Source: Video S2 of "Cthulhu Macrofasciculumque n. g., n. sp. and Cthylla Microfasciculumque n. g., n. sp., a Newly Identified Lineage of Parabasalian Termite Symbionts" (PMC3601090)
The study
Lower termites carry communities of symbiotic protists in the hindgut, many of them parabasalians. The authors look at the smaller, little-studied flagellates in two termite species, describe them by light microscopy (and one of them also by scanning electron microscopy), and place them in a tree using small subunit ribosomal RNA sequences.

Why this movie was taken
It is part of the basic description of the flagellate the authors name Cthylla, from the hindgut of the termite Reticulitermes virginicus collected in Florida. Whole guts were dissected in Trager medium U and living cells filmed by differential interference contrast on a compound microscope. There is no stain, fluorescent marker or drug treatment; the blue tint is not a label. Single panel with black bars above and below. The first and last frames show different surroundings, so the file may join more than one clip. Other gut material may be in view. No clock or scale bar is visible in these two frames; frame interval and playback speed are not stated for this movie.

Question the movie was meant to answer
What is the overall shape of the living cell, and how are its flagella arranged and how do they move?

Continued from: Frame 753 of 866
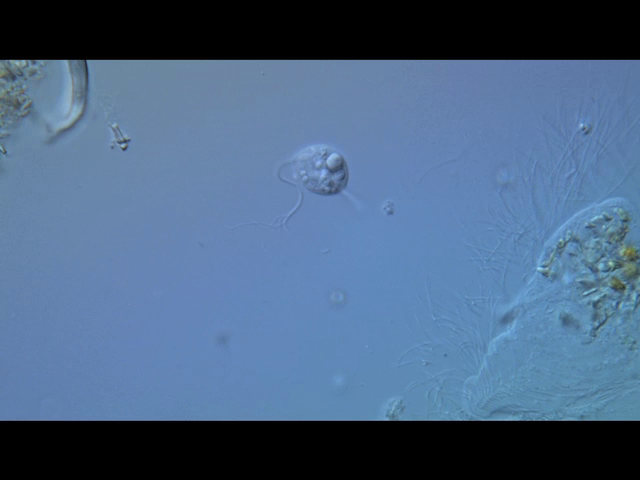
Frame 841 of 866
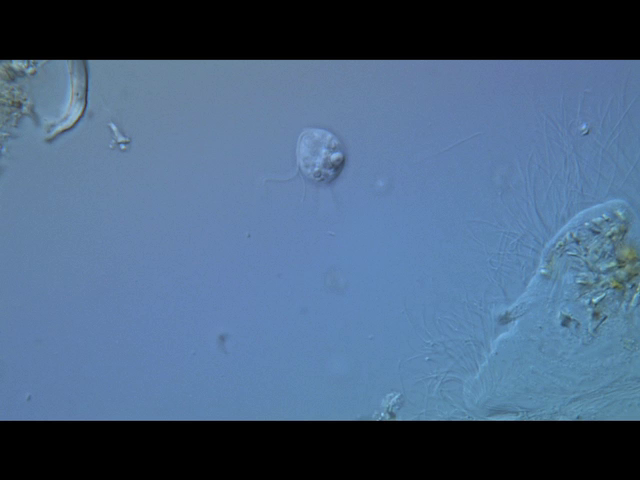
This Cthylla has settled into a repeating fold-and-reach beat. Folds near frames 750, 802 and 843 follow the one near 710, so the cycle now takes about 40–50 frames, within the first cell's 30–60; my roughly 80-frame estimate described an unusually slow stretch. Between folds the bundle reaches ahead and its bend runs out to a hooked tip, as base-to-tip propagation predicts.

Each fold steers the same way. The body and stalk turned back about 15 degrees as the flagella re-extended, then advanced with the next two sweeps, for a net turn of roughly 40 degrees. Partial reversal and weaker sweeps explain why it turns less than the first cell. In the latest fold, the bundle leaves the apex opposite the stalk, lies along one flank and then stands off it. A second, shorter strand trails rearward from that flank. The filament was seen on the same side during the earlier holds, so this may be it rather than part of the bundle.

During that fold the body shifted about a third of its length, but nearby particles moved most of that distance too, so the stroke itself added little. The stalk is out of focus, which probably makes its end look flared.

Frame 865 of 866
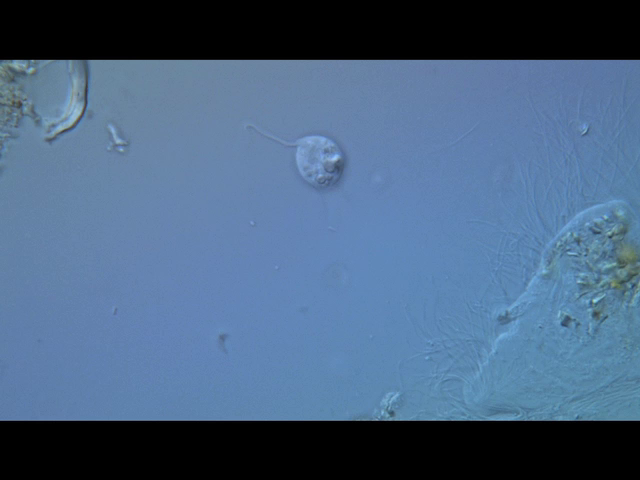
Cthylla re-extends its flagella and enters another slow phase, ending the movie with the fold-and-reach pattern intact. By frame 849 the base had swung from the flank to point ahead of the cell. The bend then moved out through the bundle, leaving it nearly straight with a small hooked tip by frame 865. Fast basal recovery followed by slower outward propagation again fits dynein activity shifting along the axonemes.

The body turned back roughly 10 degrees and slipped about a fifth of its length away from its flagella relative to nearby particles. This supports recoil and partial reversal of the preceding steering stroke, although local flow still adds uncertainty. Two faint lines diverge behind the cell; they bound the stalk and turn with it, so they are most simply the two edges of an axostyle stalk now out of focus. The shorter strand on the flank is visible early in the interval, then lost.

Together, the clips show rounded to teardrop-shaped cells with a coordinated anterior bundle whose beat mainly reorients them here. Exact flagellar number remains unresolved.

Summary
Cthylla moves by beating a bundle of flagella that arises at its anterior apex, opposite a stiff posterior stalk that is probably the axostyle. The bundle folds from its base along one flank, swinging the anterior end the other way, then reaches forward again. A slower phase follows, as the bend runs outward to the tips, presumably as dynein activity shifts along the axonemes.

The first cell (frames 1–483) repeated this cycle every 30–60 frames, most often about 40. Each sweep turned it 50–150 degrees the same way, with partial drift back between sweeps, adding up to about two full turns (about 310 degrees between frames 201 and 309 alone). Folding or gentle flexing pulled it forward, but recoil as the flagella straightened largely cancelled the gain.

A probable second cell (frames 485–865), full of vacuoles, first beat at intervals of 80–100 frames, including one slow outward bend (641–689) with little thrust or steering. It then beat every 40–50 frames (710–843), each sweep turning it only 25–40 degrees. Local flow moved it more than its own strokes did.

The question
The movie answers this partly. Shape and movement are clear: the living cell is rounded to teardrop-shaped, with a narrow, straight posterior stalk that swells slightly and tapers to a point when in focus (frames 97, 185, 485). At least four flagella, perhaps five (frames 25, 343, 427), leave one anterior point as a bundle that splays distally and is about two to two and a half body lengths long. They beat together, folding along one flank and re-extending (frames 109–145, 461–483, 753–865), and their bends travel base to tip (475–483, 641–689). A short separate filament sits on the rear flank beside the stalk in both cells and may be a trailing flagellum. Exact flagellar number and real beat frequency remain unresolved, because strands overlap, leave focus and playback speed is unknown.

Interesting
1. The first cell's turns accumulate in one direction, and the second cell's later turns do too, suggesting a built-in asymmetry in basal body arrangement or beat. Confidence is high for the turning, low for the cause; confinement under the coverslip could bias it. In Leishmania, an asymmetric base-to-tip beat also rotates the cell (PMC7595685). Track many cells in deep and shallow chambers, and compare basal body geometry by electron microscopy.

2. Strokes reorient the cell but yield little net travel. The beat may suit searching or feeding in crowded gut fluid, or may be weakened by dissection and oxygen. Confidence is moderate for low travel in these clips, low for function. Film anoxic, fresh gut contents at known frame rate with tracer beads, which would also separate swimming from flow and test whether the large neighbour drives it.

3. The short filament stays on one flank of each cell through many turns, yet changes angle within a few frames while the bundle is held still (for example 183–201). Confidence is high that it is attached, moderate that it moves on its own, and low for its identity: trailing flagellum or attached bacterium. It lies opposite the folding flank in the first cell but on the folding side in the second, perhaps because the cells are seen from different angles. Tubulin immunofluorescence with bacterial rRNA probes, plus scanning electron microscopy, would decide. The fanned stalk tip is probably only defocus.

